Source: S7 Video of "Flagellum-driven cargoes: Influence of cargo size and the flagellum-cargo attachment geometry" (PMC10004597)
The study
The authors use theory and simulation to study how a micron-sized bead is propelled by a single axoneme (an isolated, demembranated flagellum of the green alga Chlamydomonas reinhardtii, about 10 µm long, reactivated with ATP). They vary the waveform, bead size and attachment geometry, and also feed in experimentally recorded beat patterns.

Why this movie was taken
It is the experimental recording, from the group's earlier work, of a bead-carrying axoneme with 0.1 mM calcium and 80 µM ATP; a companion movie has no calcium. Its beat pattern was used as input for calculations. It is 2D microscopy in greyscale. Two panels show the same field; the right one also accumulates blue and white traces. The red line overlies the axoneme and appears to be its tracked shape; the traces appear to follow its two ends, but the text does not say which colour is which end. Printed clock 1 to 1297 msec. Scale bar 3 µm.

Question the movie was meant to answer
With calcium present, what shapes does the axoneme take as it beats, and how do it and its bead move and turn over time?

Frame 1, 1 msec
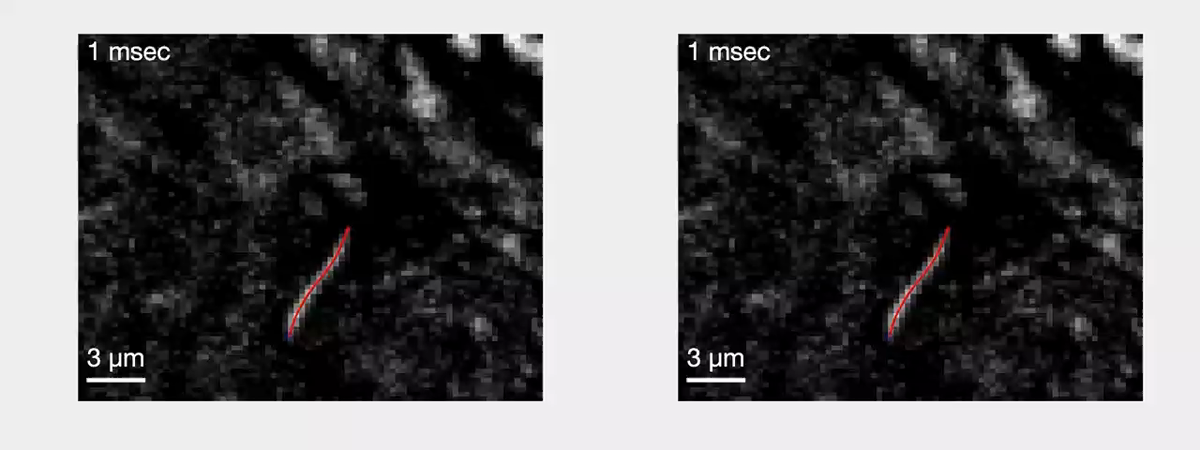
The axoneme here is the bare motor of a Chlamydomonas flagellum: nine doublet microtubules around a central pair, with dyneins that use ATP to slide neighbouring doublets. Links between doublets and their anchoring at the base turn sliding into bending, and dynein activity alternating between opposite sides makes bends travel, normally from base to tip. With the membrane removed, the bath sets ATP and calcium directly; 80 µM ATP is low and should slow the beat. In other work on these axonemes, the calcium-free beat rides on a strong static curvature that makes them swim in circles, while calcium around 0.1 mM reduces this curvature and gives a more symmetric waveform. The movie tests how that waveform moves and turns an axoneme loaded with a bead, which adds drag at its attachment.

At this instant the axoneme is a shallow S, with two gentle, opposite bends of similar size, so doublets are probably sliding in opposite senses along its length. This fits a weakly curved, calcium-type beat, but one phase cannot separate static curvature from the travelling wave. The traced length is only about 6 µm, so the axoneme may be short or partly untracked. I cannot identify the bead or the basal end with confidence, and no path has accumulated yet.

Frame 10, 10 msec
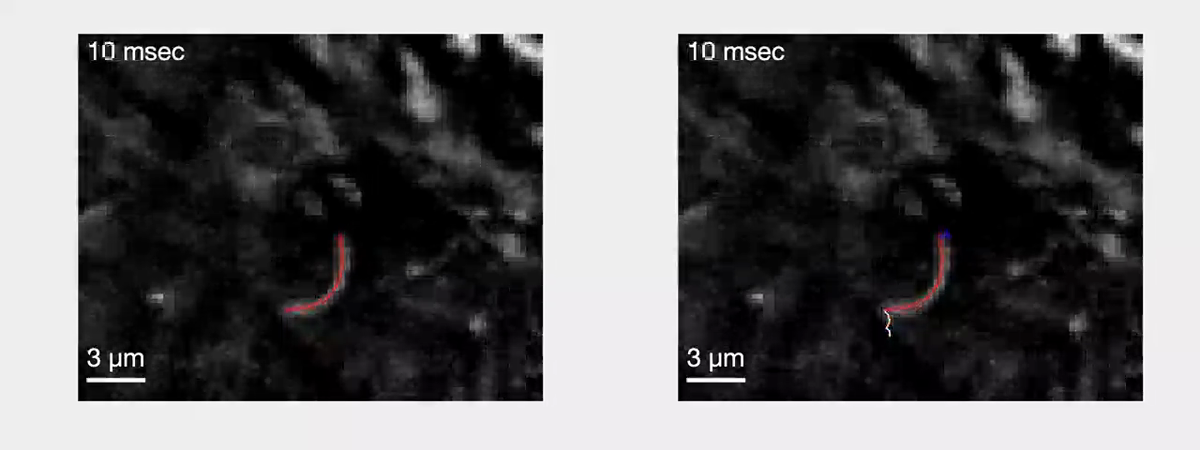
The axoneme is passing a bend along its length. The shallow S gives way within 9 msec to a single C-shaped arc turning through roughly a right angle. The bend near the end beside the pale spots sharpens and moves towards the opposite end, while the opposite bend ahead of it flattens and is lost there. Dyneins on one side are probably winning locally, with the zone of net doublet sliding shifting along the axoneme.

If bends run base to tip, as is usual in this axoneme, the end beside the spots is the base and the other is the tip. The presumed tip, followed by the white trace, sweeps about 1.3 µm; the presumed base moves only about 0.5 µm. Bead drag could restrain it, and the nearly stationary spots may mark the bead, but attachment is not visible. Strong bending to one side does not yet show static curvature; the return phase is needed for comparison.

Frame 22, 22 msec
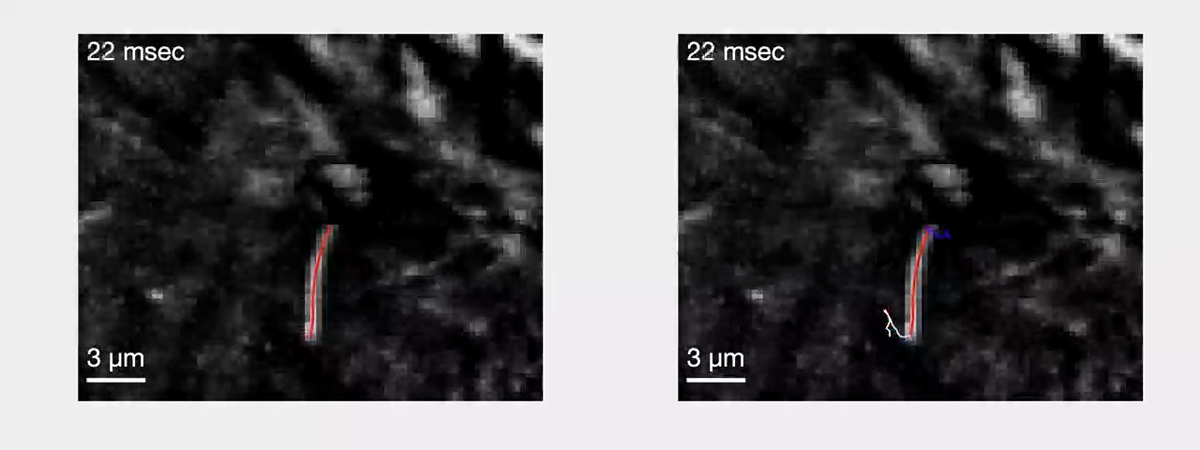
The axoneme carries the bend off its far end and begins one of the opposite sense behind it. The strong bend near mid-length at 10 msec reaches the presumed tip by 16 msec and has nearly run out by 19 msec, leaving the axoneme almost straight. By 22 msec a gentle reverse bend shows in the half nearest the pale spots. This order supports base-to-tip travel and that end being the base. Net sliding has probably reversed there as the opposing dyneins take over.

As the bend leaves, the tip swings back about 1.9 µm. The base shifts about 0.8 µm, so any bead there does not hold it fixed. The spots change too, one fading and its neighbour brightening, which could be a bead rocking or changing focus; the link is still a guess.

The reverse bend is so far much shallower than the first, but it is still young, so symmetry cannot yet be judged.

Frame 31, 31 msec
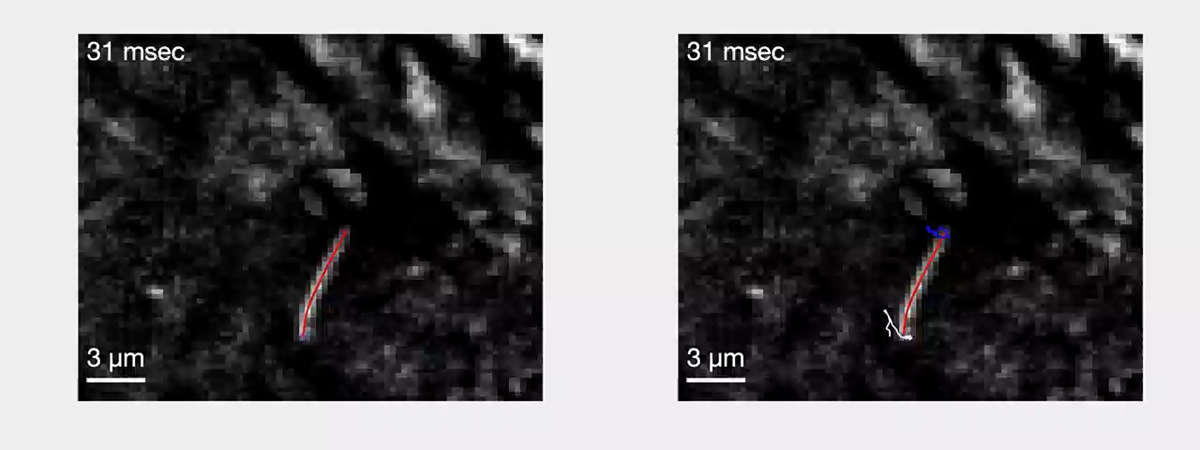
The axoneme now propagates its reverse bend towards the presumed tip. The bend moves out of the basal half through mid-length by 28 msec and lies in the distal third by 31 msec, leaving the basal half nearly straight. A second bend taking this route strengthens the base-to-tip reading. Dyneins driving the opposite sliding are probably active in a zone that shifts distally, while basal sliding relaxes before the next switch.

The reverse bend turns through only about 20–25°, against roughly a right angle for the first, and does not deepen as it travels. That imbalance suggests some residual static curvature even with calcium, but a shallow bend that lasts longer can balance a deep, brief one, and one cycle cannot exclude beat-to-beat variation or motion out of the plane.

The whole axoneme also tilts by about 10–12°, its base shifting about 0.9 µm and its tip a few tenths of a micron the opposite way. The pale spots are not carried along with the base; their brightness centre drifts back about 0.3 µm the other way as the two spots rebalance. A bead counter-rocking about its attachment could look like this, so they may still mark the bead, but one swing does not establish it.

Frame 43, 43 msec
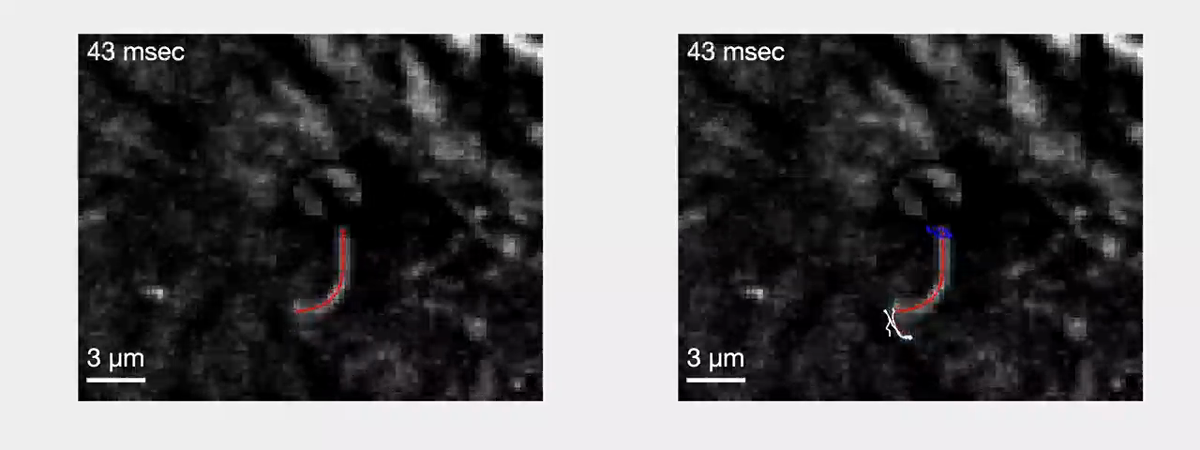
The axoneme completes its first full beat and starts a second strong bend, of the same sense as the first. By 34 msec the shallow reverse bend has run out almost to the tip. By 37 msec a new opposite bend occupies the basal half, giving an S much like the one at 1 msec. The strong bend passes mid-length again 33 msec after it did so at 10 msec, a rate of about 30 beats per second.

The new bend sharpens by 40 msec and lies just past mid-length at 43 msec, turning through nearly 90°, as deep as the first, while the basal half straightens behind it. Dyneins have probably switched sides again near the base, and their zone of net sliding has moved distally. The repeated contrast with the 20–25° reverse bend makes a one-off variation unlikely. Averaged over this first beat, the axoneme keeps a net curvature of about 0.08 per µm towards the strong bend, which fits weak residual static curvature, although motion out of the plane remains possible.

The tip sweeps about 1.4 µm, while the base returns to within about 0.2 µm of its position at 31 msec. The pale spots have also rebalanced to nearly the pattern they had at 10 msec. That return in step with the beat favours an attached bead, though one repeat is thin evidence.

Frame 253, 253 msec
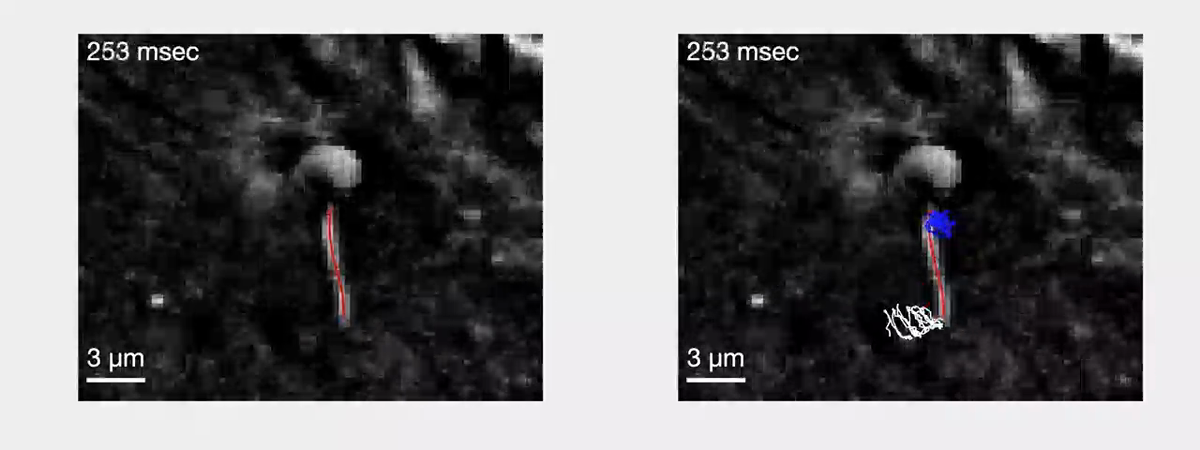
The axoneme keeps beating while it turns and pushes its load base-first. Successive beats take 33–48 ms, about 40 ms on average, and the strong bend still runs from the basal half to the tip with a much shallower reverse bend between. Dynein switching and wave travel therefore continue reliably at 80 µM ATP, with some variation in timing.

The imbalance repeats in every beat, but it is partly one of timing. The strong bend is deep and brief, the reverse bend shallow and long, so they partly cancel. Averaged over the latest beats, net curvature is only about 0.02–0.04 per µm, down from about 0.08 at the start. Static curvature is therefore weak.

From beat to beat, the tip's loops step sideways by nearly 2 µm in total, towards the convex side of the strong bend, while the base advances only about 1 µm. The mean axis has thus swung about 15–20° about a point near the base. Unequal bends could leave a net torque each cycle, and bead drag probably keeps the pivot near the base.

The pale spots are now one crescent about 3 µm across, displaced about 1 µm in the base-first direction with the base, while a nearby speck is not. They shift a few tenths of a micron in every beat, in step with the base and opposite to its sideways swing, so they are probably the attached bead, rocking as it is driven. The crescent probably comes from subtraction of the time-averaged image and says little about the bead's own shape or size; the junction remains unresolved.

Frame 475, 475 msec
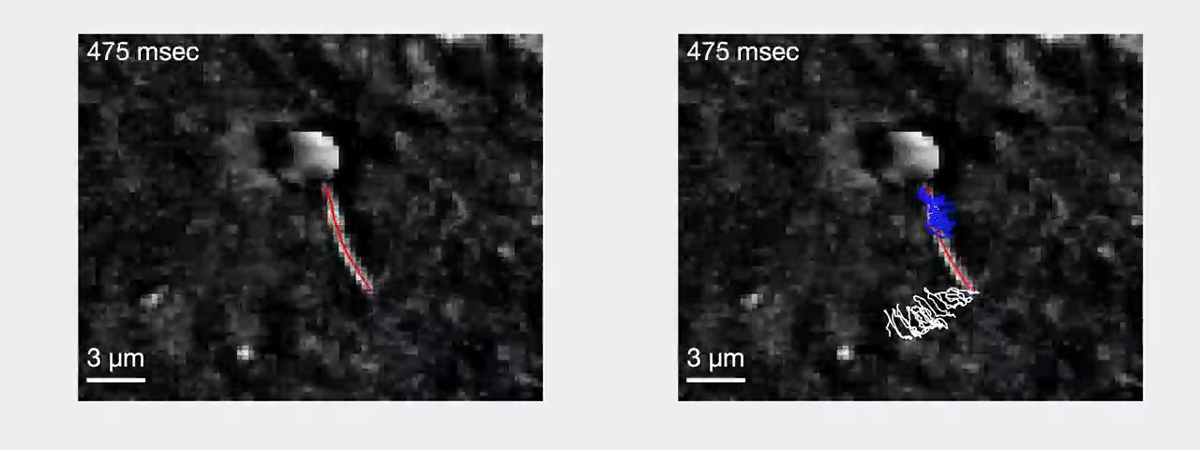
The axoneme now turns faster while it keeps pushing its bead base-first, so it follows a curved path. Since 253 msec the base's track has advanced about 1.3 µm towards the bead, and the tip's loops have shifted about 2 µm, still towards the strong bend's convex side. The mean axis has swung a further 25° or so, most quickly between about 280 and 400 msec. The bead has moved about 1.3 µm, but a loose speck also shifts about 0.4 µm in a similar direction, so part of this may be fluid drift.

The beat still lasts about 42 ms, but bend depth varies. The strong bends near 280 and 322 msec reach about 120°, the deepest so far, and later ones about 70–85°, while reverse bends stay at 25–30°. Those two deep bends fall in the stretch of fastest turning. Averaged over these beats, the net curvature is only about 0.02–0.07 per µm, so the imbalance reflects a brief deep bend alternating with a long shallow one as well as weak static curvature.

Within each beat the base swings about 1.1 µm sideways. The bead jumps base-first by several tenths of a micron, up to about 0.8 µm, as the strong bend runs tipward, then slips back during the reverse bend. Net propulsion is therefore a small remainder of a large oscillation. Moving in step, the base is probably attached to the bead's surface and rocks it, although the bead's changing crescent is partly an effect of background subtraction.

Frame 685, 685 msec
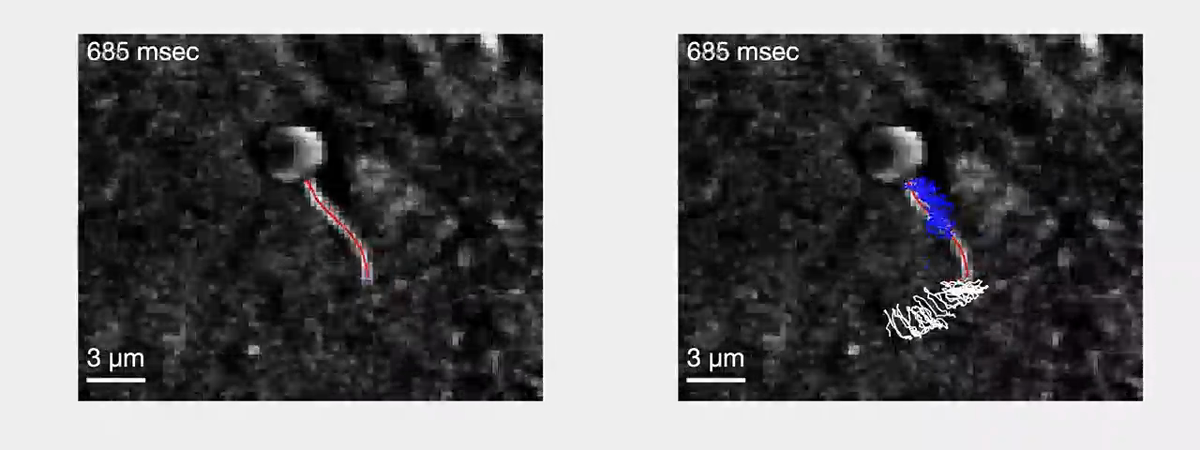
The axoneme is still beating and pushing its bead base-first, but its turning has almost paused. Averaged over whole beats its axis has swung only about 3–4° since 475 msec, against about 25° in the stretch before, and the tip's newest loops largely overlap, edging about 0.6 µm further. The bead has still moved about 0.7 µm and the base about 0.65 µm. Loose specks do not share this shift, so propulsion now looks likelier than drift.

The rhythm became irregular during the pause. Most beats take 33–48 ms, but one lasts about 60 ms, from 535 to 595 msec: the axoneme stays nearly straight to weakly reverse-bent from about 550 to 580 msec before the next strong bend starts. Switching near the base was probably delayed there. It then recovers, with a strong bend of about 100° near 634 msec.

Each beat is also uneven in time. The shallow reverse bend lasts over 20 ms, whereas the strong bend appears near the base within about 6–9 ms, reaches 60–65° in the latest beat and nears the tip by 685 msec. Dyneins favouring the strong bend's side may slide the doublets faster. With that asymmetry persisting, slower turning may reflect axoneme roll, bead orientation or contact with the surface; these frames cannot separate them.

The base now meets the bead's clear rim, which strengthens the case for surface attachment.

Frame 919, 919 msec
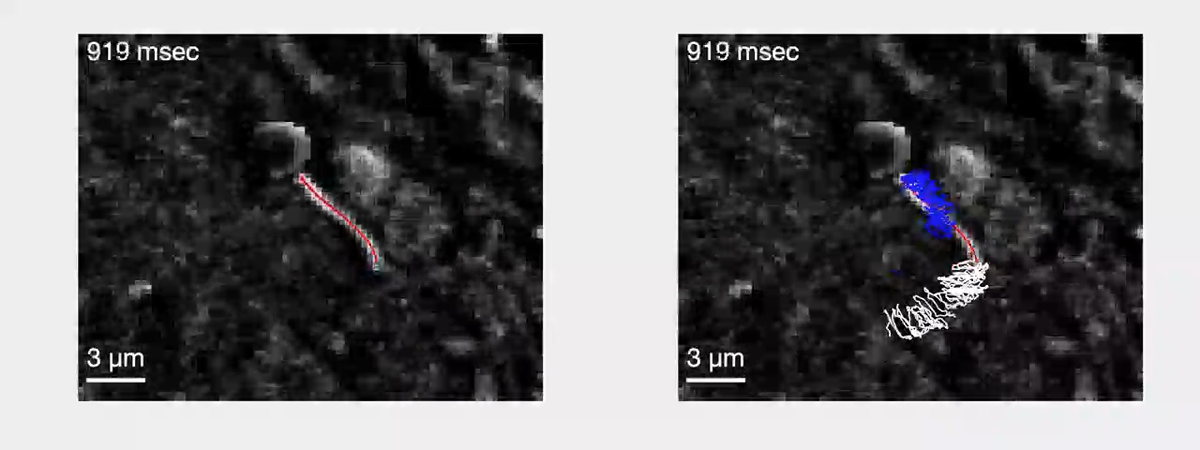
The axoneme keeps a stable beat, still drives its bead base-first and has resumed turning in the same sense. Its latest beat takes about 39–42 ms. Over roughly six beats the mean axis has swung about 12°, or 2° per beat, well above the near-pause just before it but only about half the rate of the fastest turning.

The newest tip loops climb about 1 µm, now more towards the bead than sideways. The bead has moved about 0.7 µm and the base about 0.45 µm. The bead now lies more nearly in line with the axoneme, so it may have pivoted at its attachment. It still jumps base-first by about 0.6 µm as each strong bend runs tipward and slips back during the reverse bend. Its crescent partly reflects background subtraction, so its shape is a poor guide to how the bead itself is oriented.

The uneven rhythm repeats: the reverse bend (25–30°) lingers for over 20 ms, then a strong bend of about 60° forms near the base within 6 ms, reaches 75–80° and runs tipward. Turning has paused and resumed with little change in this waveform, so the asymmetry alone does not set the turning rate. Bead geometry, axoneme roll or surface contact probably modulates it.

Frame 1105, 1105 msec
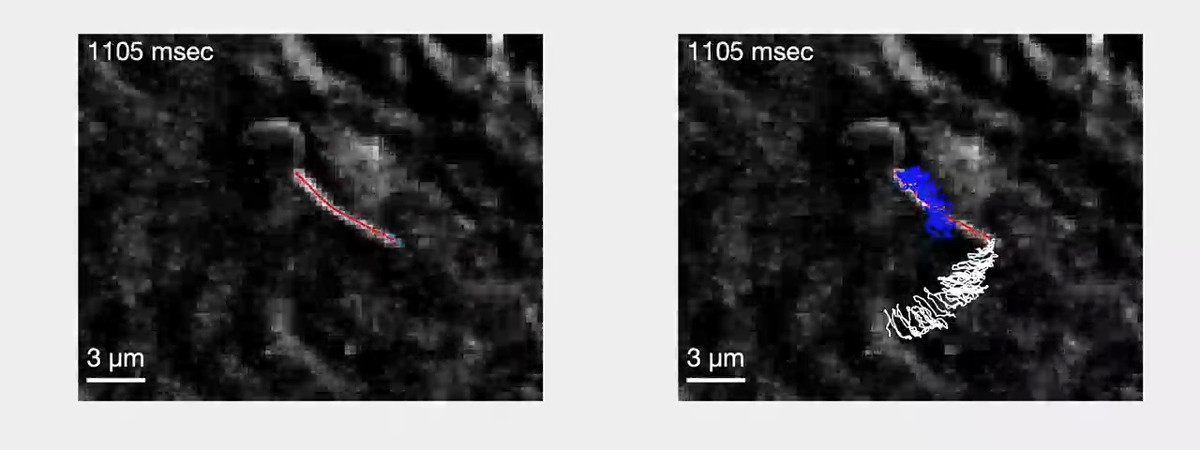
The axoneme goes on beating, though more slowly and with shallower strong bends, and still turns and pushes its bead. The last four beats take 39–51 ms, about 45 ms on average. Over them the base advances about 0.4 µm, the tip about 1 µm and the mean axis turns about 10° in the same sense, still near 2° per beat. The bead's outline advances about 0.5 µm, similar to its wobble within one beat, so its share is less certain than the axoneme's.

The waveform has not become symmetric. The strong bend starts near the base, deepens in the distal half and leaves the tip within about 20 ms, while the 20–30° reverse bend occupies most of the rest. Most strong bends since about 960 msec reach only about 55–70°, and the net curvature over a beat stays small, about 0.02 per µm. Turning therefore continues on a weak static curvature. The difference in speed and depth between the two half-beats could itself leave a torque, as a second-harmonic beat does in human sperm (PMC5680276), but that link is a guess here.

As the strong bend runs out, the base swings nearly 1 µm around the bead's rim and the bead shifts after it, suggesting a compliant attachment, though a small gap leaves the junction unresolved.

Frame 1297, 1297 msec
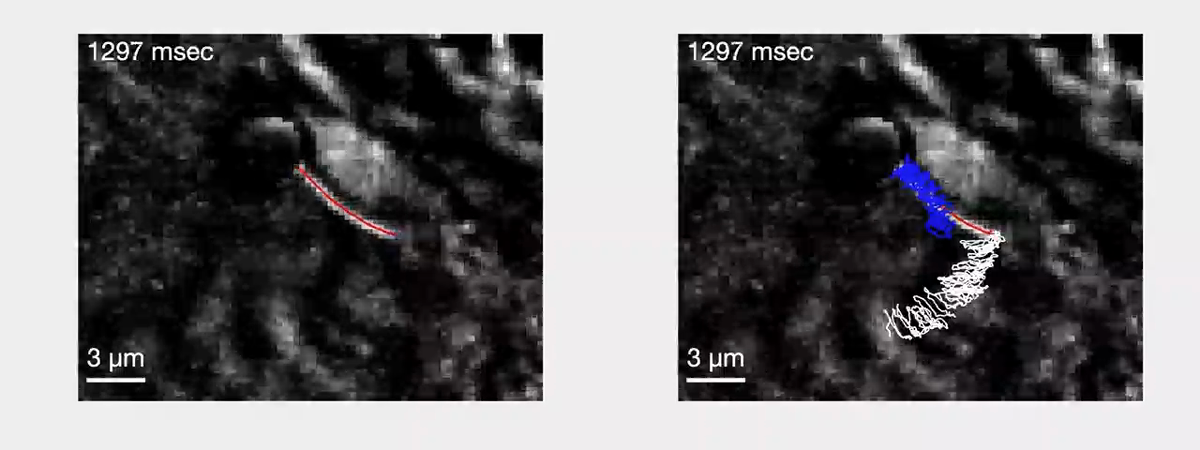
The axoneme keeps beating, but turning has almost stopped and forward travel has slowed. Over the last four beats, which shorten from about 50 to 40 ms, the mean axis turns only about 2°, the base advances about 0.2 µm and the tip about 0.4 µm. The base now creeps at about a quarter of its speed before 475 msec. The motor is not failing: a strong bend starts at the base, reaches 80–90° near mid-length within about 10 ms and runs out at the tip by 1282 msec, followed by a 25–30° reverse bend. Dynein switching and the asymmetric waveform therefore persist. Axoneme roll, surface contact or a pivoted bead could explain the loss of travel; these frames cannot separate them.

Out-of-focus material is bright beside the axoneme, on the side towards which it was turning, but it has brightened gradually since about 300 msec, in a background whose whole pattern has reversed between the start and the end. It is probably in large part a residue of background subtraction and drift, so it is weak evidence for an obstacle.

The bead alternates between a faint ring and a bright crescent within the beat. It is still pushed base-first by about half a micron with each strong bend and slips back, and in a background-subtracted image that wobble can change its appearance without any motion in depth.

Over the whole record the axis has turned about 70° in one sense.

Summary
Dyneins in the demembranated axoneme slide doublet microtubules, and structural links turn that sliding into bends. Successive bends run from the bead-side end to the free end (1–43 msec), making the bead end the probable base. That rests on wave direction alone; the same group has also attached beads to the distal end (PMC8218302). A strong bend (about 55–120°) alternates with a shallow reverse bend (mostly 20–35°). The first beats last about 33 msec and the mean is about 42 msec, near 24 per second, with one drawn-out beat of about 60 msec (535–595 msec). The waves push the bead base-first, in jumps during each strong bend followed by slips back. The mean axis turns in one sense, about 70° in all, but unevenly: fast until about 475 msec (roughly 90–110° per second), nearly paused to 685 msec, about 50° per second to 1105 msec, then almost stopped. The base's track advances about 4 µm, slowing from nearly 6 to about 1.5 µm per second. The motor kept working throughout; why travel and turning faded is not shown.

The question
Largely answered. With calcium, the axoneme cycles through shallow S-shapes, a strong C-shaped bend, near-straight shapes and a shallow reverse bend (1–43 msec, repeated to 1282 msec). The mean curvature is weak, about 0.04 per µm, because the strong bend is brief and the reverse bend long. The calcium-free companion axoneme, measured the same way, holds about 0.17 per µm, never bends the other way overall and turns through more than a full circle in a second. That fits earlier work, in which calcium reduces static curvature (PMC8218302), but the companion axoneme is about twice as long and shows no bead, so one pair cannot isolate calcium. The tip traces loops that step sideways along an arc, while the base and probable bead advance on a shorter, curving path (253, 919 and 1297 msec). Bead rotation, the junction, motion in depth and the cause of slowing are unresolved, and only about 6 µm of axoneme is traced.

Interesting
1. The asymmetry is largely one of timing. The strong bend forms within about 9 msec, whereas the reverse bend occupies about 22 msec, and the beat carries a second harmonic about half as large as the first. In human sperm a second harmonic steers the cell (PMC5680276); here that is a guess, since turning per beat follows the harmonic only weakly. Opposing dynein sets may slide at different rates. Faster imaging across ATP and calcium levels, and of dynein-arm mutants, would test it.

2. Turning pauses, resumes and fades without beat failure. The near-pause includes the 60 msec beat, but later turning returns with much the same waveform, so something besides bend shape probably matters: axoneme roll, bead orientation or surface contact. The bright material beside the axoneme at 1297 msec is probably mostly a background residue, so an obstacle is poorly supported. Imaging in depth, well away from surfaces, would separate these.

3. The bead moves in step with every beat, by about 0.4–0.8 µm base-first and back, and in the early beats it swings sideways against the base. Attachment is therefore well supported, and compliance or rocking is likely. The changing crescent is not good evidence for bobbing, because background subtraction can produce it. A bead with a fluorescent mark, tracked in three dimensions with a labelled base, would distinguish pivoting, rolling and depth motion.

